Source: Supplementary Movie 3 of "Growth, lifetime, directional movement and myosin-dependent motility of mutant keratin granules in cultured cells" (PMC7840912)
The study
The authors film living human MCF-7 breast adenocarcinoma cells that stably produce a fluorescent mutant keratin 14 (EYFP-K14R125C, a mutation site of the skin-blistering disease epidermolysis bullosa simplex). The mutant keratin forms cytoplasmic granules, which are detected and tracked by software (TrackMate in Fiji).

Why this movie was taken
It shows the tracking of one selected granule at high magnification in a small region of one cell; no drug treatment is mentioned. Single panel, confocal fluorescence. White/grey signal is EYFP-K14R125C. The green circle marks the selected granule and the green line its track, already drawn in full in the first frame. Magenta circles mark granules belonging to other tracks; thin grey lines are probably those tracks. Circles are detection markers, not outlines of granule size. The cell periphery is at left, the cell centre towards the right. 3 frames per min (20 s apart), printed clock 00:00 to 29:40 min. Scale bar 1 µm.

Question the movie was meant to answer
How do the position, movement and brightness of a single keratin granule change over the time it can be tracked?

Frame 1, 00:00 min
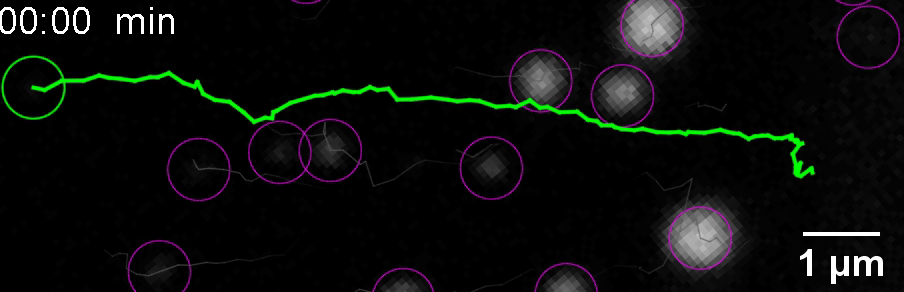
The system is the keratin assembly machinery of a living MCF-7 epithelial cell. Keratins are obligate heteropolymers: type I K14 pairs with a type II partner, here probably the cell's own K8, and normally elongates into filaments that resist mechanical stress. In other epithelial cells, new keratin particles form near the cell edge, move inward with help from actin, grow and join the network, while soluble subunits are released farther in and reused (PMC4805305). R125C alters the start of the K14 rod domain, a site critical for filament elongation, so the mutant protein collects in granules instead. The movie tests how one such granule moves and gains or loses EYFP-K14R125C during its lifetime.

At the start, the selected granule lies at the peripheral end of its track and is barely above background, so it holds very little labelled keratin and is probably newly nucleated. The parent recording projects five focal planes that cover most of the granule signal, so poor focus is an unlikely reason for the faintness. Several peripheral neighbours are similarly faint, while the brightest granules lie farther inward, consistent with growth during inward travel, although one faint detection near the centre shows the gradient is not strict. The precomputed track runs about 10 µm toward the cell centre, mostly directed, ending in a short, tangled stretch.

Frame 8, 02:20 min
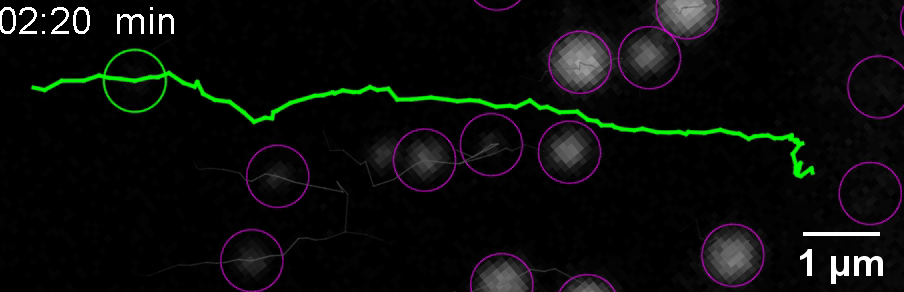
The mutant keratin granules are being carried inward together, fastest near the cell edge. The selected granule has covered about 1.3 µm in 2 min 20 s (roughly 0.6 µm/min), and its peripheral neighbours advance about 1.0-1.3 µm along nearly parallel paths. The brighter inner granules move only about 0.5-0.6 µm. This shared direction and inward slowing suggest transport by a common carrier, probably retrograde actin flow, rather than diffusion, although actin is not labelled here.

The selected granule remains barely above background, with at most a slight rise. Elsewhere, two granules farther inward brighten as they travel, consistent with gaining EYFP-K14R125C. Another inner granule, among the brightest at the start, steadily falls to about half its signal while still moving inward. Because several focal planes are projected, subunit loss is the likelier reading, so gain and loss of keratin run side by side. A faint granule is newly detected among brighter ones around 01:20, so new granules may also arise away from the extreme edge.

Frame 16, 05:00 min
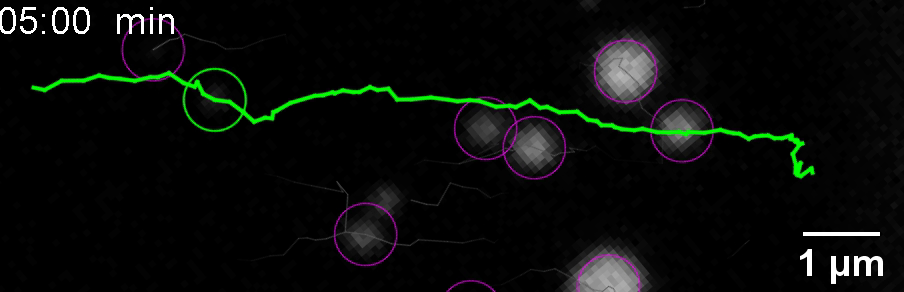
Inward transport continues, but distance from the edge alone no longer predicts speed. The selected granule advances about 1.1 µm (0.4 µm/min), nearly stalling around 04:00-04:40, while several granules ahead of it cover 1.4-1.5 µm and the brightest only about 0.6 µm. Local attachment or crowding probably modulates a shared carrier.

The selected granule is still very faint but has roughly doubled its signal, the first sign that it takes up EYFP-K14R125C while it travels. Two granules at the lower border come together near 04:00 and stay as one larger, brighter body, suggesting growth by coalescence as well as subunit addition. A closely approaching peripheral pair stays separate, although the tracker drops one.

Farther inward, one of the granules that was brightest at the start fades out by about 03:00-03:20, having lost signal steadily since 00:00, and a second inner granule declines to nothing by 05:00. A large keratin load therefore does not prevent loss. A very faint granule is detected near the edge. This fits a cycle of peripheral assembly and central dissolution, known for mutant keratins elsewhere (PMC7177522).

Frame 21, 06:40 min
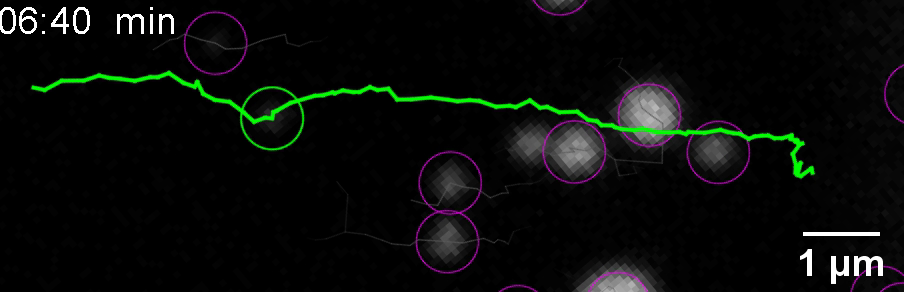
The inward transport continues, but individual granules do not move in step. The selected granule advances about 0.8 µm. It moves at roughly 0.6 µm/min for the first minute, then at about 0.4 µm/min as it rounds the kink in its track. Its peripheral neighbour covers a similar distance or slightly less, while the inner granules manage only about 0.5-0.65 µm. The brightest granule moves mostly sideways, closing on a neighbour from about 1.5 to 1.1 µm. These bends and unequal speeds suggest that local attachments, perhaps to actin or existing keratin, deflect granules within a shared inward flow.

Close approach does not ensure fusion: the lower pair travels inward together, then separates slightly. One member regains its tracker mark, so losing a mark need not mean dissolution.

The selected granule is still faint but again gains roughly half of its signal, so after about 3 µm of travel it holds several times its starting label. No other granule touches it, which favours subunit addition. The granule farthest inward in this group dims by about a third, probably through subunit loss.

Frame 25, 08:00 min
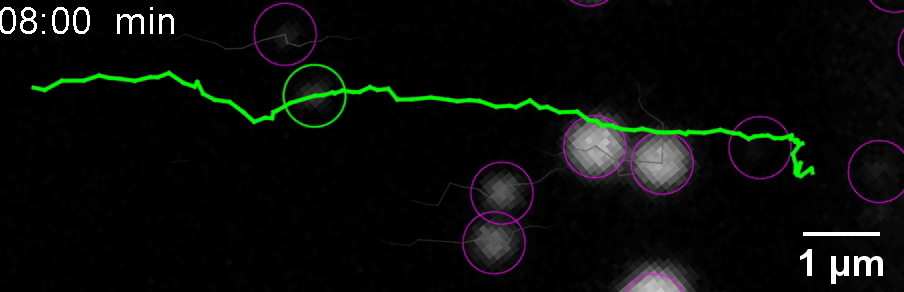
Two mutant keratin granules in the inner group coalesce. The pair just behind the brightest granule forms one elongated body at 07:00, which becomes rounder and brighter by 08:00. It does not split, which favours true fusion over chance overlap, and the rounding suggests loosely bonded keratin that can rearrange. The brightest granule keeps drifting sideways to about 0.9 µm from this body, yet stays separate, as does the lower pair, so proximity alone is not enough.

Just inward, the next granule fades from moderate to barely detectable in 80 s while moving about 0.55 µm. Its steady decline fits subunit loss, which could resupply soluble keratin, and it happens without any arrest.

The selected granule almost stalls at the kink until about 07:20, then speeds up to about 1 µm/min, while its peripheral neighbour advances steadily. A brief local tether that released would explain this. The selected granule keeps gaining EYFP-K14R125C, by about a third over this interval, although it is still dim beside the inner granules.

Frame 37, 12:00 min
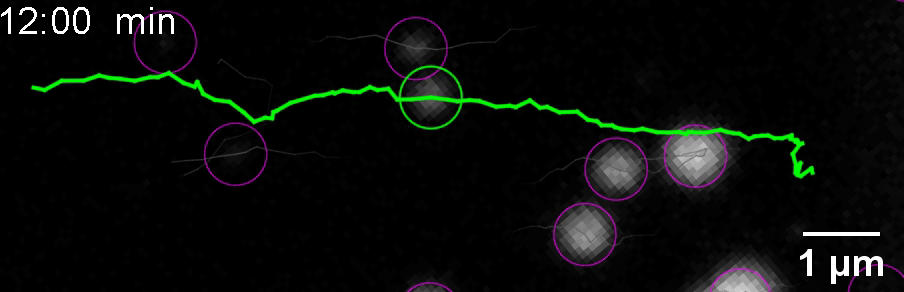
The two bright granules of the inner group, ahead of the selected one, fuse. At 08:00 they are still separate, by 08:20 they form one elongated body, and by about 09:20 it has rounded up. It stays single while moving about 1 µm inward from 08:40, so true coalescence is the best reading. From 09:20 to 12:00 this body shrinks and loses about a third of its total signal. Neighbours brighten meanwhile, so subunit loss is likelier than compaction, bleaching or focus, and fusion does not mean lasting growth.

The selected granule's gain in EYFP-K14R125C now becomes obvious. Its signal rises more than twofold over 1.5 µm of travel without visible fusion, and the lower pair brighten even as they drift from about 0.65 to 0.9 µm apart. This supports subunit addition. The selected granule and its neighbour both speed up after 11:20, to about 0.65-0.8 µm/min, fitting a shared carrier.

Two very faint granules are detected near the edge from 10:40 and move inward, while the faint inner granules disappear, again fitting peripheral assembly and central dissolution.

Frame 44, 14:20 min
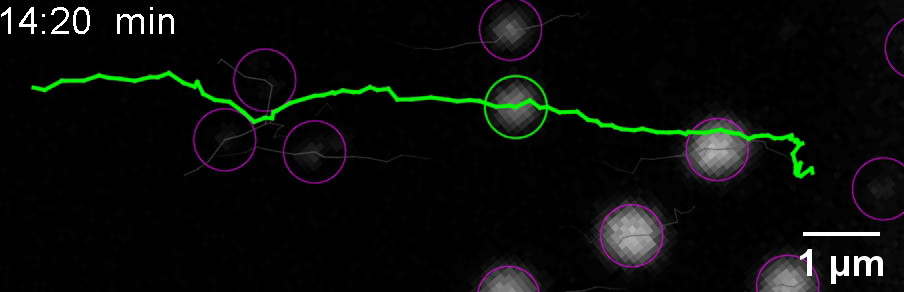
Keratin granules fuse because their inward speeds differ. The large body ahead of the selected granule almost stalls while the inner member of the lower pair catches up, closing from about 1.0 to 0.8 µm by 12:40. By 13:20 they form one elongated body, which rounds up by about 14:00 and does not split. The merged body is no brighter than the larger partner was at 12:00, and its total signal falls by about a fifth in the minute after contact. The large partner was already losing signal before it, so keratin loss outweighs what fusion brings in.

The other member of the lower pair brightens by about a third without merging, which favours subunit addition. The selected granule advances about 1.1 µm (0.5 µm/min) and gains about half again in EYFP-K14R125C. Its neighbour draws level but veers away, from about 0.65 to 1.0 µm, so they probably follow separate local paths within the shared flow.

Nearer the edge, two faint granules are picked up from 13:20 and move inward, again fitting peripheral assembly. A faint detection also appears farther inward, so faintness alone does not identify new granules.

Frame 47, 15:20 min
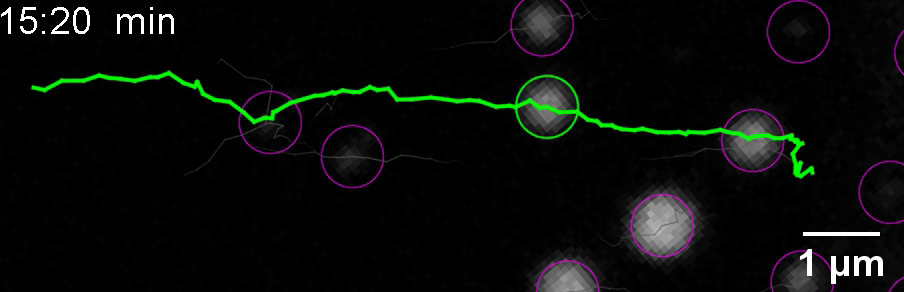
Mutant keratin granules now show opposite fates along the inward path. The granule just ahead of the selected one is the body that fused at 13:20, and it loses about 40% of its signal while moving about 0.5 µm. Another inner granule, at the lower border and itself a product of an earlier merger, fades more sharply after 14:40. Over the same minute the selected granule gains almost a third, and the unfused member of the former lower pair also brightens. Uniform bleaching or a whole-field focus shift would not produce this contrast, and the recording projects several focal planes, so subunit loss near the cell centre is the likeliest reading. Fusion has not protected these bodies.

The selected granule advances about 0.4 µm but slows from roughly 0.5 to 0.3 µm/min. Meanwhile, the bright granule trailing the unfused one covers nearly 0.8 µm and closes from about 1.8 to 1.5 µm, so unequal transport again brings potential fusion partners together.

Near the edge, two faint granules converge to about 0.8 µm by 14:40, then only one is detected. A fainter lobe persists beside it, so a merger is not shown.

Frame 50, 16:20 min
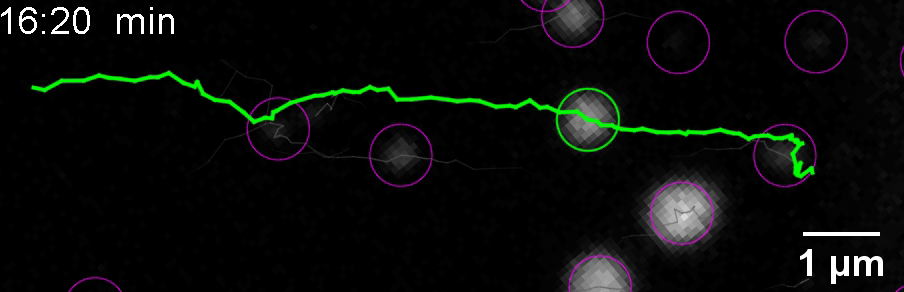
Opposite fates along the inward path become clearer. The fused body ahead of the selected granule keeps losing signal, going from fairly bright to faint by 16:20 while still moving about 0.45 µm, and the earlier merger product at the lower border also drops out. The first is fading close to where the selected granule's own track ends, so this is probably a zone of dissolution, and loss there does not need transport to stop.

Toward the edge, one small granule takes in a fainter lobe beside it around 15:20-15:40, rounds up and brightens over 0.65 µm, so early growth can include small mergers as well as subunit addition.

The selected granule gains a further sixth or so of its signal and recovers to about 0.55 µm/min, so its slowing was temporary. A faint peripheral granule shifts only about 0.15 µm beside the kink where the selected one stalled earlier, which is compatible with a local obstacle or attachment site.

The bright unfused granule below the selected track pauses around 16:00, yet its trailing neighbour gains little, remaining about 1.4 µm away. A very faint inner granule detected from 15:40 shows no net inward movement.

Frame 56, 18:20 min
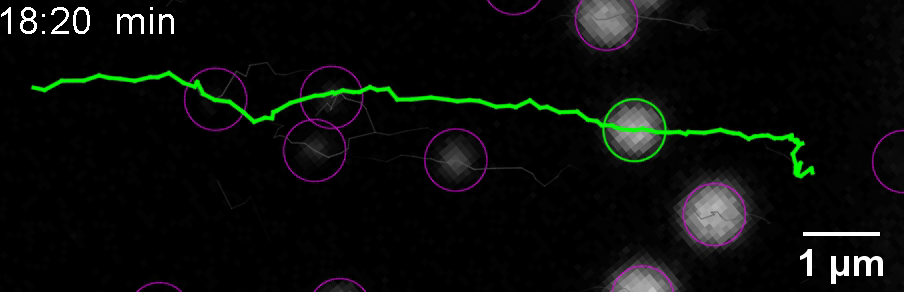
The selected granule takes up more labelled keratin while its inward transport slows. Its EYFP-K14R125C signal rises by about a quarter without visible fusion as it advances about 0.6 µm in uneven steps (0.3 µm/min, down from 0.55). A granule alongside it roughly doubles its signal. The bright unfused granule below them, by contrast, has passed its maximum and begins to dim slightly after about 16:40, so granules side by side gain and lose keratin independently. Ahead of the selected granule, the fused body near the end of the selected track drops out after 16:40, completing its decline, most likely by dissolution.

Near the edge, the granule held beside the kink stays put until about 17:00, then moves inward with little change in signal, which fits a temporary attachment. A fainter lobe just inward of it is marked as a separate granule from 16:40, so the two had not merged. A faint newcomer detected from 17:40 moves about 0.4 µm in 40 s along the selected granule's former route, suggesting a shared local path.

The unfused bright granule pauses from 17:00 to 17:40 and then advances, but its trailing neighbour keeps pace about 1.4 µm behind, so no new merger occurs.

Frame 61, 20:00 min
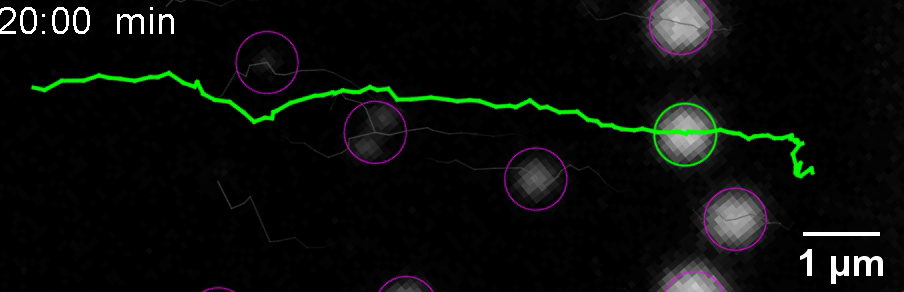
Two small keratin granules are being brought together on the peripheral side, but they have not yet fused. The granule freed from the kink closes on its neighbour from about 0.7 to 0.45 µm, and by 20:00 the tracker counts them as one although two lobes remain visible, so a merged detection can precede any real coalescence.

The selected granule advances about 0.65 µm (0.4 µm/min), fastest around 18:40-19:20 and then slowing. Its EYFP-K14R125C still rises, by about a sixth. The granule trailing it brightens by about two fifths over about 1.1 µm of travel without fusing, again favouring subunit addition.

The bright unfused granule below the selected track moves only about 0.3 µm and loses about a quarter of its total signal, while the selected granule and the one trailing the shrinking granule both brighten. That contrast fits local subunit loss. The trailing one closes from about 1.4 to 1.2 µm.

The faint newcomer leaves the selected granule's former route, which weakens the idea of a persistent path, though so dim a granule could be mislinked.

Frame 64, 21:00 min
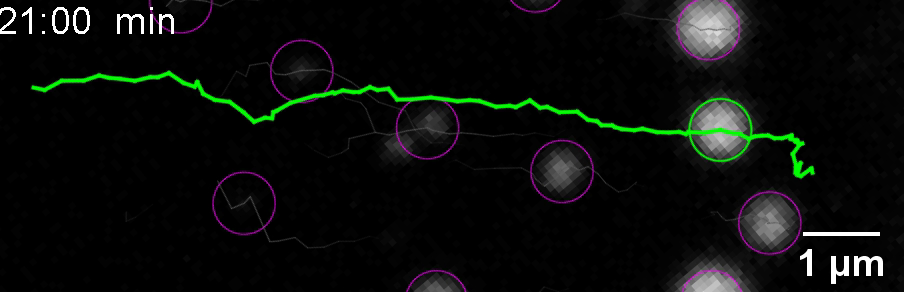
The two small peripheral granules have still not fused. Their lobes separate slightly, from about 0.45 to 0.55 µm, as the inner one advances about 0.6 µm and its partner only about 0.4 µm, and the tracker's single mark shifts onto the inner lobe. Unequal transport can therefore part granules as well as bring them together, and contact probably has to last for the keratin to bond.

The selected granule's EYFP-K14R125C signal is levelling off, rising by less than a tenth. It almost stalls until 20:20, then moves inward at about 0.6 µm/min, again fitting a brief restraint that releases.

The unfused granule ahead and below slows progressively over about 0.45 µm and loses another third of its signal while the selected granule stays bright. This supports local subunit loss near the centre, and the projection of several focal planes makes sinking out of view less likely.

A barely visible granule detected from 20:20 on the peripheral side zigzags inward about 0.45 µm, consistent with continued assembly there.

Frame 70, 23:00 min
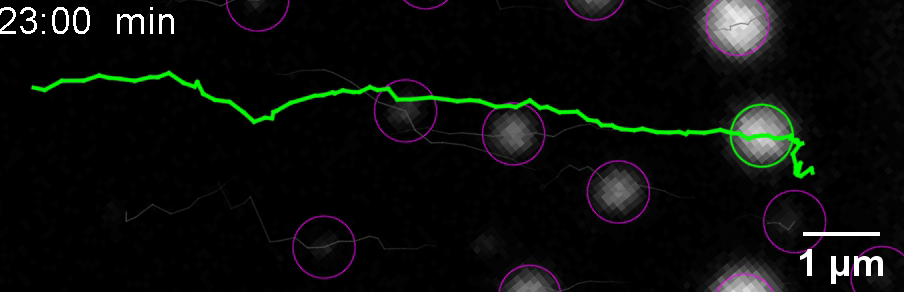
The two small peripheral keratin granules fuse. The inner lobe almost stops while its partner catches up. They form one elongated body at 21:20 that rounds up by about 21:40 and stays single over roughly 1 µm of travel, again consistent with loosely bonded keratin that rearranges after contact.

At the inner end, the granule that had been shrinking below the selected track completes its decline. It fades steadily from moderate to barely detectable over only 0.33 µm. It had grown without merging with any marked neighbour and had been as bright as the selected granule is now, so its rise and fall resemble one complete granule life. The selected granule nearby stays bright and reaches a plateau in EYFP-K14R125C. This local loss strengthens the case for a dissolution zone where the selected track ends.

The selected granule advances about 0.55 µm at an even 0.3 µm/min without stalling. Meanwhile a faint peripheral granule accelerates after 22:00 to about 1 µm/min and brightens slightly. During this interval, then, transport is again generally faster toward the edge, as expected if the carrier slows inward.

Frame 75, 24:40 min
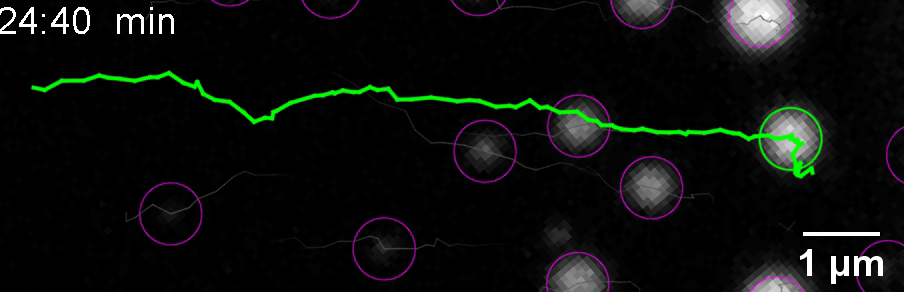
The selected granule reaches the end of its directed inward run and practically stops. It covers about 0.4 µm, creeping at 0.2-0.35 µm/min until 24:20, and then shows no net advance as it arrives at the bend where its track becomes tangled. Its EYFP-K14R125C signal stays at its maximum plateau, so it arrests fully loaded, before any loss of keratin. The retrograde carrier probably weakens here, or the granule becomes tethered.

The three smaller granules behind it cover about 1.2, 0.85 and 0.45 µm, the outermost moving farthest, so the two on its former route close from roughly 1.5 to 1.25 µm apart. All three brighten without fusing, again favouring subunit addition over merger. The shrinking granule below the selected one drops out of detection after 23:00, completing its decline, most likely by dissolution.

Near the edge, a barely visible granule is picked up from 23:20, hesitates until 23:40 and then moves inward at about 0.6 µm/min, fitting continued peripheral assembly.

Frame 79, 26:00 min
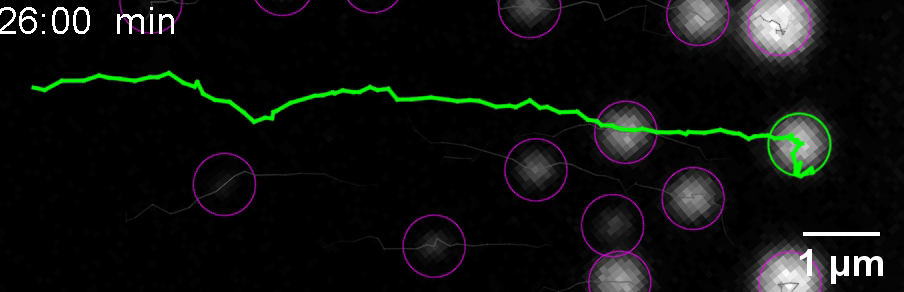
The selected keratin granule is now held almost in place while inward transport continues behind it, and its label begins to fall. It shifts only about 0.15 µm in 80 s (0.1 µm/min), confirming the arrest, whereas the three granules following it advance about 0.55-0.7 µm at nearly constant spacing. The nearest narrows its gap to the stalled granule from about 1.9 to 1.5 µm. The very bright granule at the same depth also creeps only about 0.3 µm, so a weakening of the retrograde carrier near the centre now seems likelier than a tether on one granule. The selected granule's EYFP-K14R125C drops steadily by about an eighth from around 25:00 while its followers brighten, an early sign of subunit loss rather than bleaching.

Toward the edge, one faint granule brightens slightly while slowing from about 0.8 to 0.3 µm/min, consistent with subunit addition. Another, newly marked at 26:00 beside a brighter granule, was already visible and moving at 24:40, so first detection does not date assembly, a caution for the earlier newcomers.

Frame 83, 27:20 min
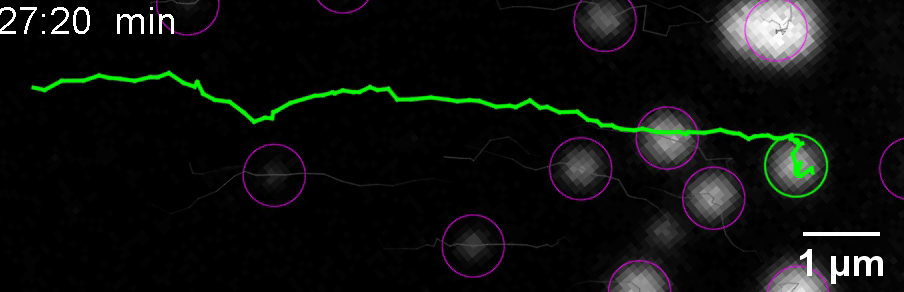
Keratin granules now pile up and fuse where inward transport stalls. The very bright inner granule makes almost no inward progress while the neighbour behind it closes from about 1.1 to 0.95 µm by 26:40. By 27:00 they form one elongated body, which is more compact by 27:20. The rapid rounding favours coalescence, though the merged state has been seen for only 20 s. Arrest of the leading granule thus creates fusion partners, adding to the effect of unequal speeds.

The selected granule makes no inward progress. It rests until about 26:40, then shifts sideways by about 0.3 µm, so the inward carrier no longer dominates its motion and a rigid tether is unlikely. Its EYFP-K14R125C signal falls by another quarter while the granule trailing on its former path brightens, so subunit loss continues. The very bright body at the same depth does not dim, so depth in the cell alone does not set the moment of loss.

Followers still advance about 0.25-0.7 µm, and the nearest closes to about 1.15 µm. One faint granule loses its mark yet remains visible, so it has not dissolved.

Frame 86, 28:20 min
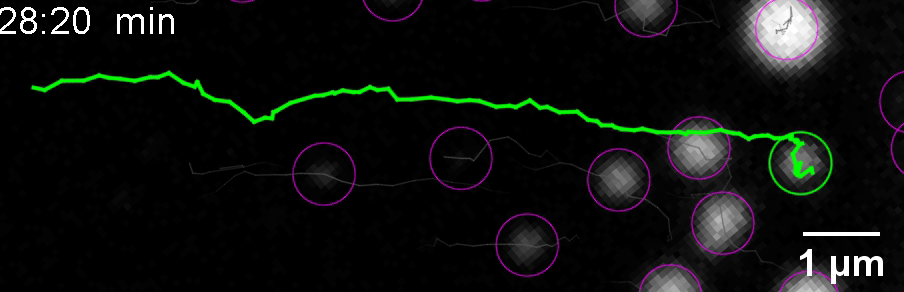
The selected keratin granule loses labelled keratin faster. Its EYFP-K14R125C signal falls by more than a third over the minute while it moves less than 0.1 µm, and the follower on its former path brightens while advancing about 0.4 µm. This contrast makes whole-field bleaching unlikely, and the projected focal planes make sinking out of view less likely, so subunit loss where inward transport fails is the best reading.

Fusion continues behind it. The small faint granule that had lost its mark trails a second, lower follower, touches it by 28:00 and is no longer separate at 28:20. That follower is then elongated and shifted toward it, as in early coalescence. The shift also leaves it farther from the selected granule, about 1.25 µm away. The very bright body has rounded up and stays single, confirming its fusion.

The two faint peripheral followers still travel about 0.65-0.7 µm. A barely visible granule detected from 28:00 lies well inside the edge, so faint granules may also arise there.

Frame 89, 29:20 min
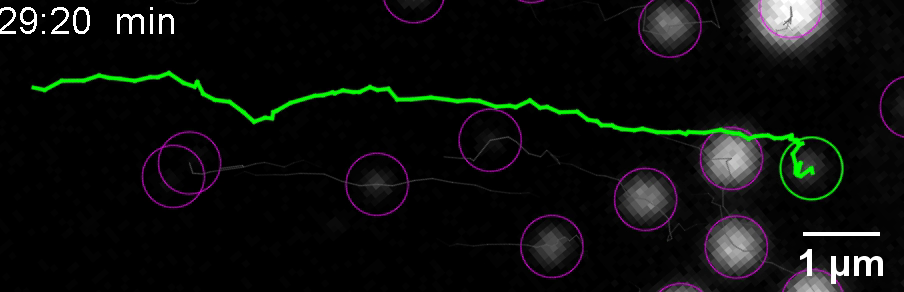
The selected granule has now lost most of its EYFP-K14R125C and sits at the very end of its track. Its signal falls by more than half within the minute, to a small fraction of its peak, while it shifts only about 0.15 µm. The follower on its former path brightens over the same minute, so bleaching or a whole-field focus change cannot explain the loss. Gradual subunit release is the likeliest reading, probably returning keratin to the soluble pool. Over its lifetime, this granule moved inward, gained label, stalled, and only then faded.

The lower follower, which had merged with the small neighbour, rounds up by 28:40 and stays single, confirming that fusion. The follower on the former path advances about 0.4 µm without fusing, narrowing its gap to the selected granule from about 1.3 to 1.05 µm without touching it, so the lost label was not passed on by merger.

Toward the edge, a faint granule still covers about 0.7 µm. Two barely visible granules are newly marked farther out at 29:20. Both were already visible and moving inward a minute earlier, consistent with continued peripheral assembly, though first marking does not date it.

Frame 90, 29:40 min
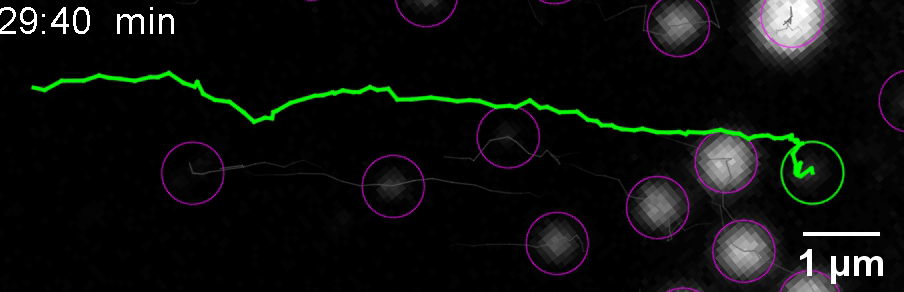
The selected granule has almost dissolved. Its EYFP-K14R125C is now close to background, about a tenth of its peak, and it shifts less than 0.1 µm, so the movie ends as its keratin becomes too faint to follow. The follower on its former path stays bright but gains no ground, drifting back about 0.1 µm, and the gap widens to roughly 1.1 µm. Twenty seconds is too short to call this a lasting arrest, but it again rules out merger as the route of loss.

Farther out, two faint granules still move inward at about 0.6-0.7 µm/min, so the carrier, probably actin flow, remains active there. The two barely visible granules marked at 29:20 now share a single mark, but both lobes are still present, so neither has been lost.

Over nearly 30 min, the selected granule travelled about 10 µm inward, gained label without visible fusion, stalled and then faded. That sequence fits a keratin turnover cycle, although subunit release and recycling were not measured directly.

